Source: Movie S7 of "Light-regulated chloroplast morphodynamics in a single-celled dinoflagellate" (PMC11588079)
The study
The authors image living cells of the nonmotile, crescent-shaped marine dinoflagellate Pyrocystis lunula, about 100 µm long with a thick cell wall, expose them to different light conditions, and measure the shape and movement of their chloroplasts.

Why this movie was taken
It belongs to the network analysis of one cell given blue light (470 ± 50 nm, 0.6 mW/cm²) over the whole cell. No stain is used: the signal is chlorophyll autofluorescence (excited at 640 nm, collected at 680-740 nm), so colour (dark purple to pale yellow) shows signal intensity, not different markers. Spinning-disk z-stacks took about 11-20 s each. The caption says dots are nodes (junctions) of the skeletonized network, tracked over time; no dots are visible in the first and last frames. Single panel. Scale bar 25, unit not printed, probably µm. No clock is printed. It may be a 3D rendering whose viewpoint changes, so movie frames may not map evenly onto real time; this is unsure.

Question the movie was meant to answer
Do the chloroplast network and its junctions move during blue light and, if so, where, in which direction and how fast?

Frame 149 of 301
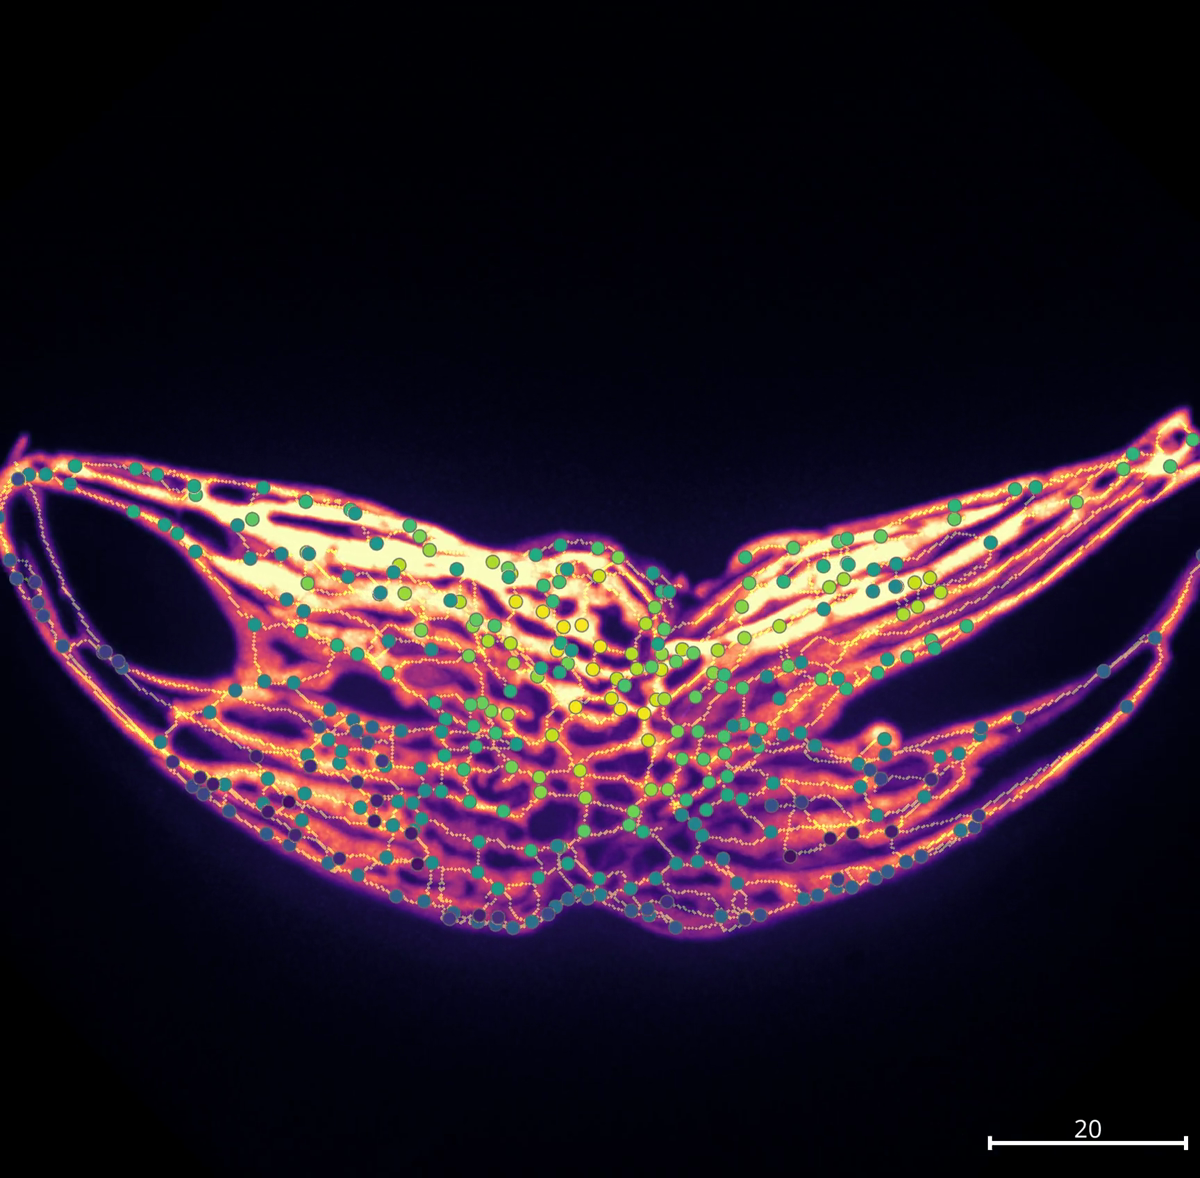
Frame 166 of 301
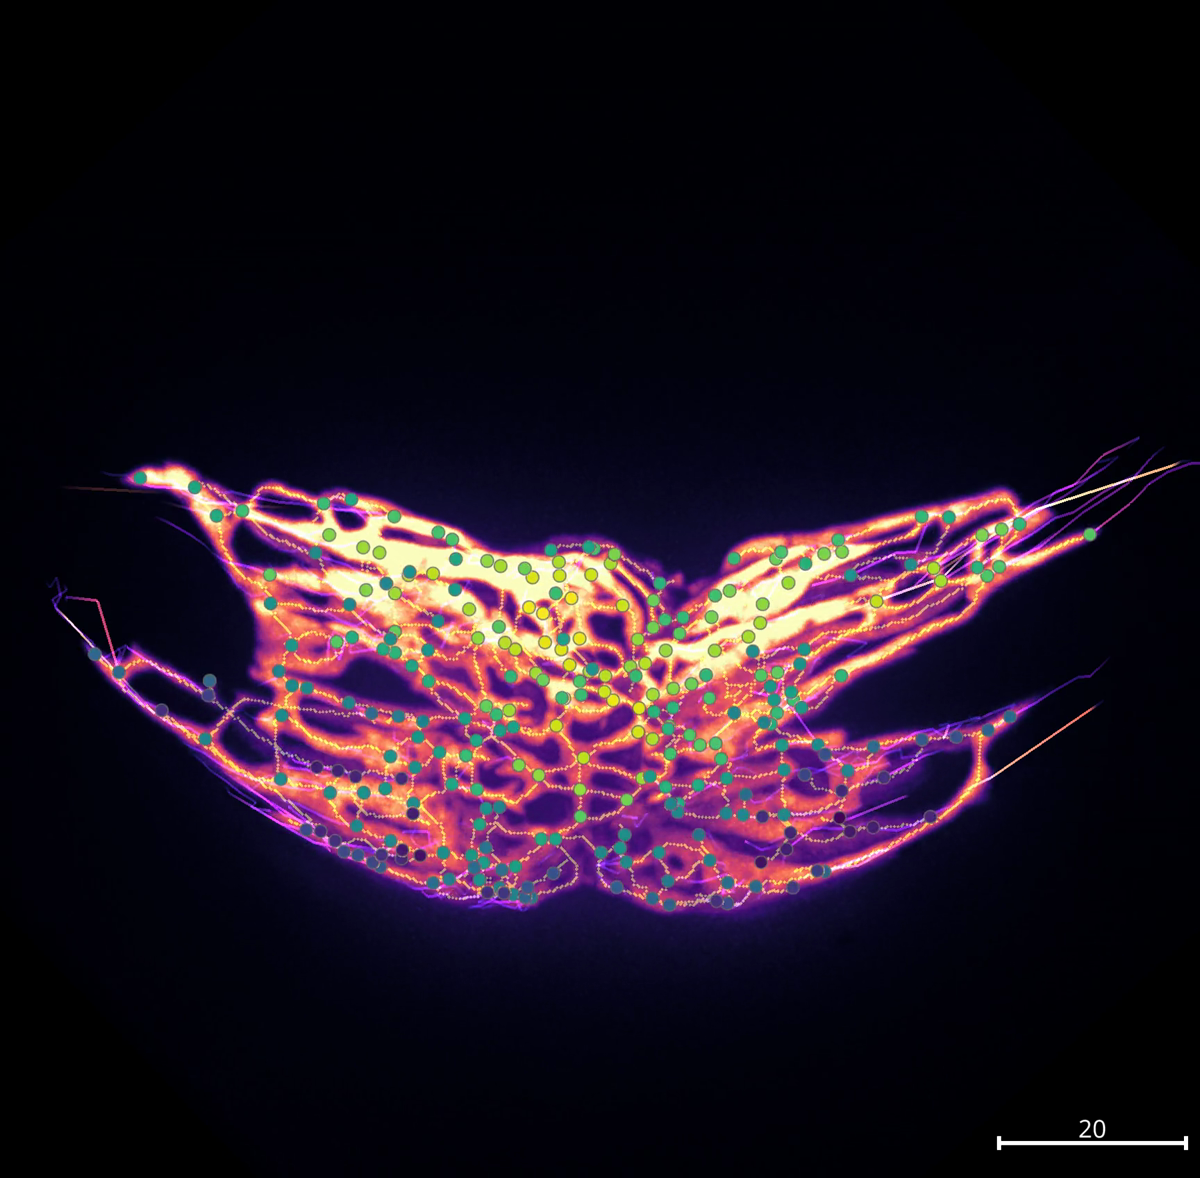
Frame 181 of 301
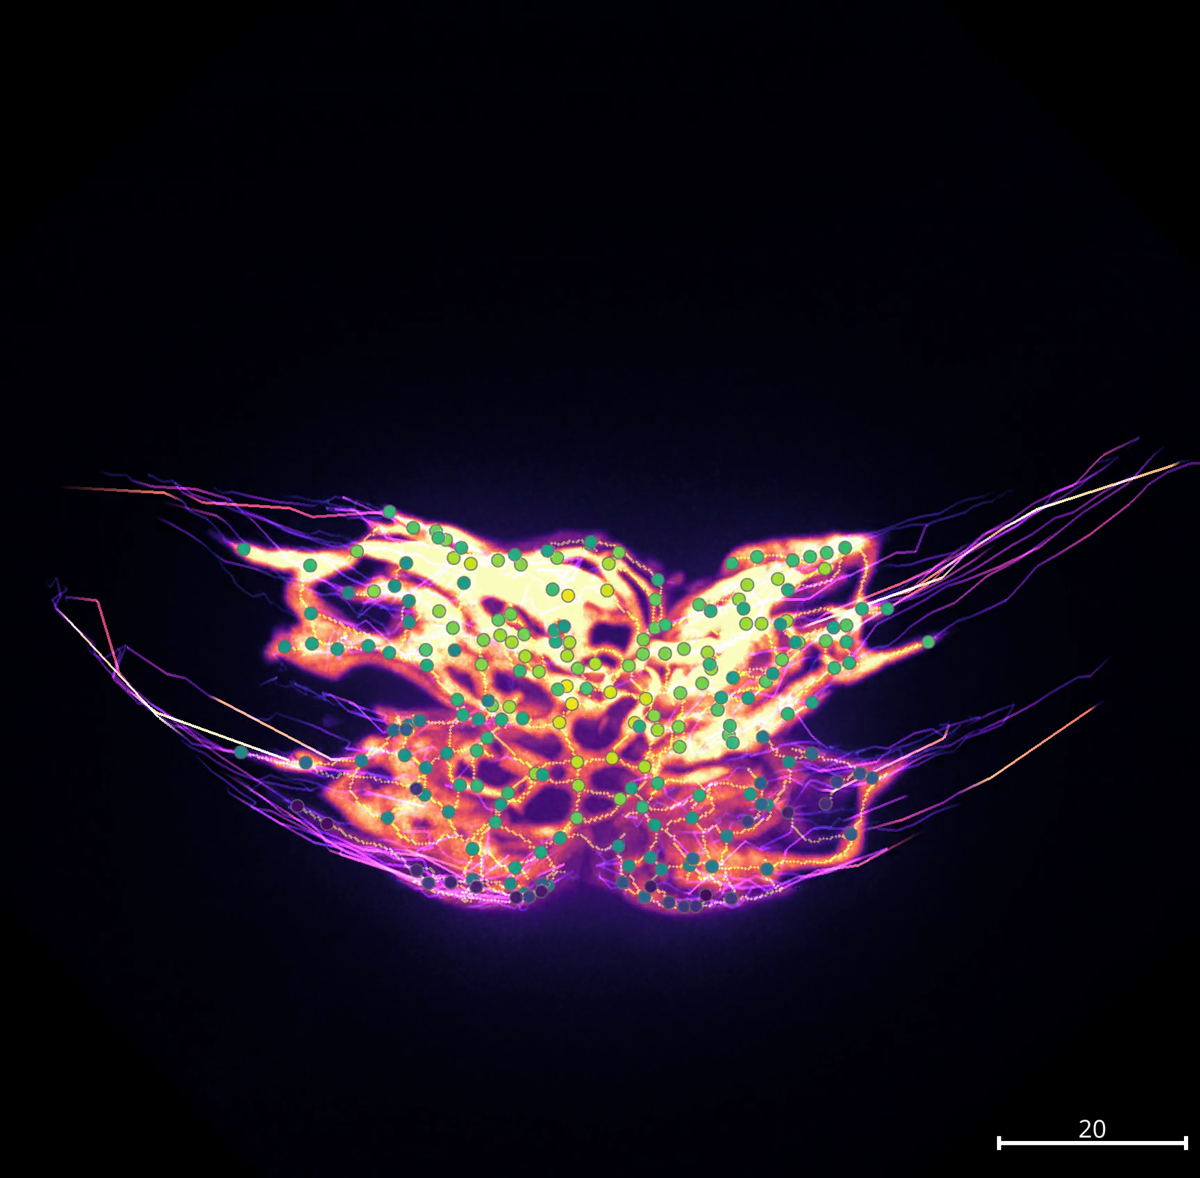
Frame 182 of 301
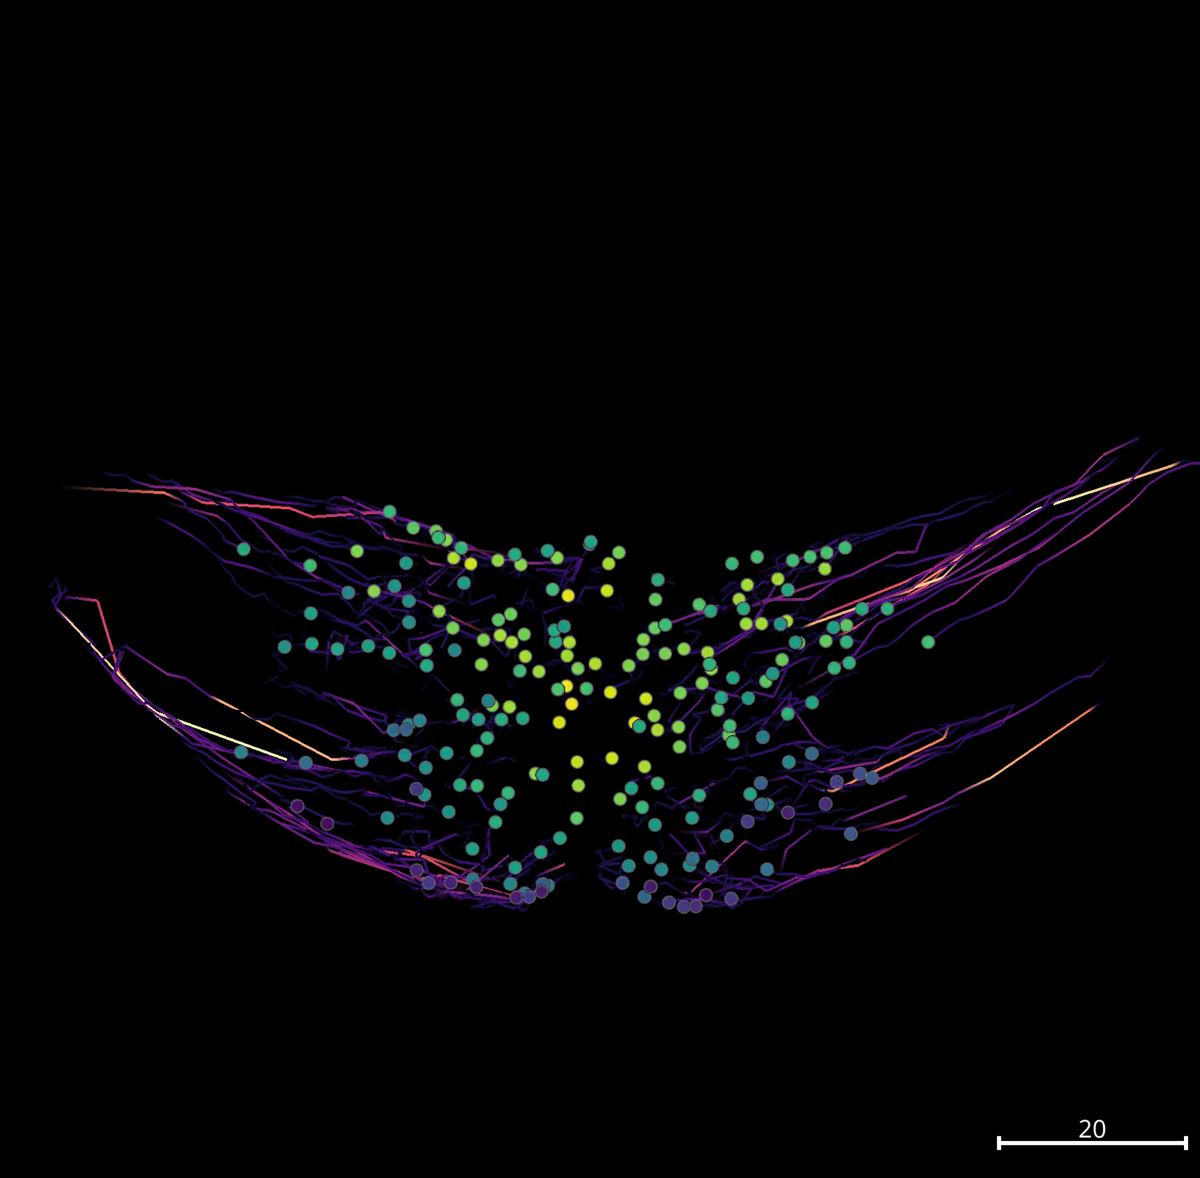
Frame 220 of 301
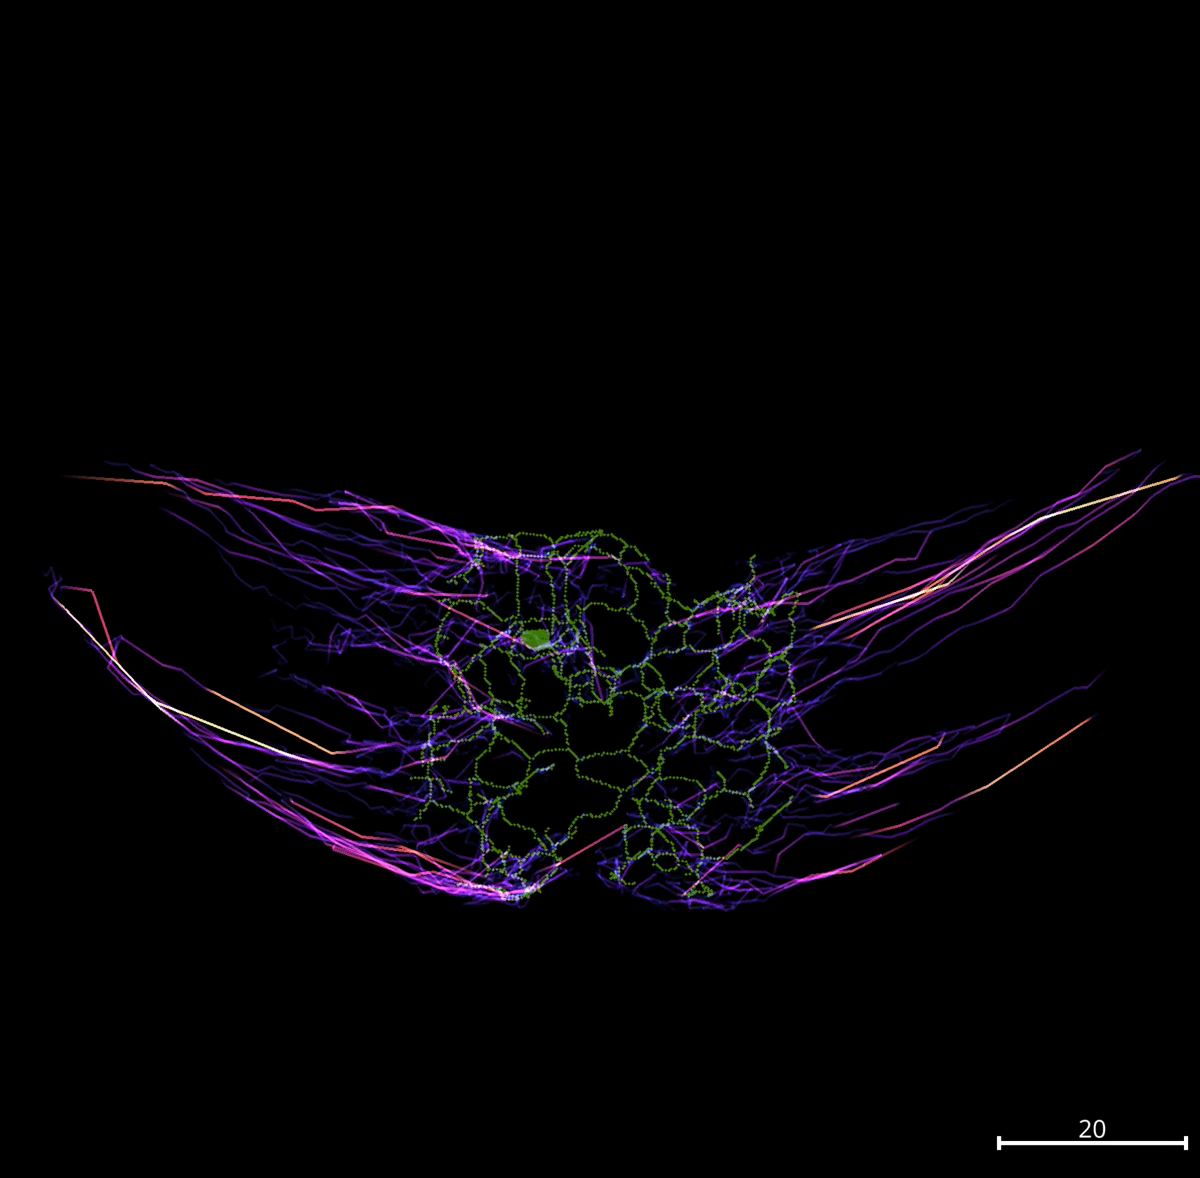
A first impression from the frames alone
Plastid shortens about threefold without widening. Seen: between frames 149 and 220 the plastid falls from about 124 to about 40 scale units along the cell, while its extent across the cell stays near 40. The reverse playback (frames 272-301) shows the same. A solid or gel-like body squeezed this much should bulge sideways. Inference: slits between near-parallel strands take up the shortening, so the open network behaves like a foldable lattice with an in-plane Poisson ratio near zero. The rigid wall may also block widening, and plastid could thicken in depth, which this projection hides.

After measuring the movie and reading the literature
Light-shrunk plastid shortens without widening; authors say so
When blue light makes this alga's net-like chloroplast pull in to about a third of its length, its middle does not bulge sideways in any of three cells measured, which the authors already report and explain by the net folding into its own gaps.

What cannot be tested here comes first: depth, volume and mechanism are not recoverable from these 2D movies, and no cell without wall contact was filmed. What can be tested is shape.

Under blue light the reticulate chloroplast of Pyrocystis lunula withdraws from both horns and packs into the cell centre. The first reader saw that this threefold shortening is not paid for by widening, and proposed that a net with open slits folds into itself.

The observation holds. Scaled by each frame's own bar, plastid length falls from about 124 to 41-42 units while the width of the middle 20 units stays at 34-38 over three thresholds. The overall transverse extent does shrink, from about 60 to 40, because the upturned horns empty; only the waist is constant. The view is not foreshortened: an affine fit to Movie S4 of the same cell gives stretch factors of 1.03 and 1.00. The closing 'expansion' returns to the starting image and is probably a replay.

The waist fails to widen in three of three cells. It holds at 38 µm in the main cell, and narrows from 20.4 to 16.4 µm in S5 and from 38.3 to 28.4 µm in S6, recovering to 36.4 µm in red light. Measurements against this: a higher threshold gives a 6% rise in the main cell, and a fixed threshold that segmented haze gave 40 to 49 µm. Fluorescence also fell about threefold in S5 and S6, so their narrowing is uncertain.

The lattice explanation is favoured, not shown. Confinement alone predicts a plastid pressed to the wall; in the one fully retracted brightfield cell the dense plastid ends about 5-8 µm inside it, though clear cytoplasm may fill that gap. Thickening in depth remains open: central intensity rose 1.7-fold in the main cell, but fell in the other two. Most shortening happens in the arms while the width is the waist's, and the contraction is active, so a Poisson ratio is an analogy.

Decisively, the paper says all this. Its text discusses Poisson's ratio under wall confinement, compares the structure with auxetic materials and cork, and ascribes unidirectional contraction to folding between strands. The supplement rests its model on 'negligible expansion or contraction in perpendicular directions'. Figs 1-3 and S2 show it; Fig. 4 is local stimulation. No width, depth or volume plot was found, and searches found no nearer case.

Verdict: real, repeated in three cells, already reported with the same interpretation. Only the numbers, and a possible cell-to-cell difference in waist narrowing, are added.

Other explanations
1. Wall confinement alone prevents widening (about 15%). For: plastid lies close to the wall and was already broad at the start. Against: the S1 compacted plastid (about -14 to +18 µm) is not against the wall shadows (about -21 and +25 µm), and 2 of 3 cells narrow. The gap may hold clear cytoplasm, so confinement is not excluded as a contributor.
2. Thickening in depth takes up the volume (about 20% as main cause). Untestable here; intensity in the middle 20 µm rises 1.7-fold in S4 (2162k to 3622k), as this rival predicts, but falls in S5 and S6. Saturation in S4 and fading in S5/S6 make both uninformative. No volume or depth found in the paper.
3. Rendering, threshold or view artefact (about 5%). Against: holds at three thresholds, in S4-S6 with their own bars, and the affine test shows no tilt.

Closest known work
PMC11588079 (opened; the source paper) is the nearest: same cell, observation and interpretation, including Poisson ratio near or below zero and wall confinement. What is left as new is only numbers for waist width against length in three cells. Abstract-only hits, not opened: PMC8791937 (auxetic polymer networks) and PMC4680941 (buckling honeycombs), the same mechanical idea in non-living or simulated materials. Searches found no nearer paper; older Pyrocystis papers cited by the source did not appear in them.

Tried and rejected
Fixed global threshold on S4: gave 40 to 49 µm widening; rejected because haze was segmented (outline in the a check picture lies well outside the plastid), and a relative threshold gives 0-6%. Core-intensity test for depth: inconclusive. View tilt: first attempt failed for a missing library, rerun by affine fit excluded it. S1 wall gap: first run failed, second picked up the wall shadow, third separated plastid edge from wall dips on most lines, though at 120 grey levels some lines still merged with the wall.

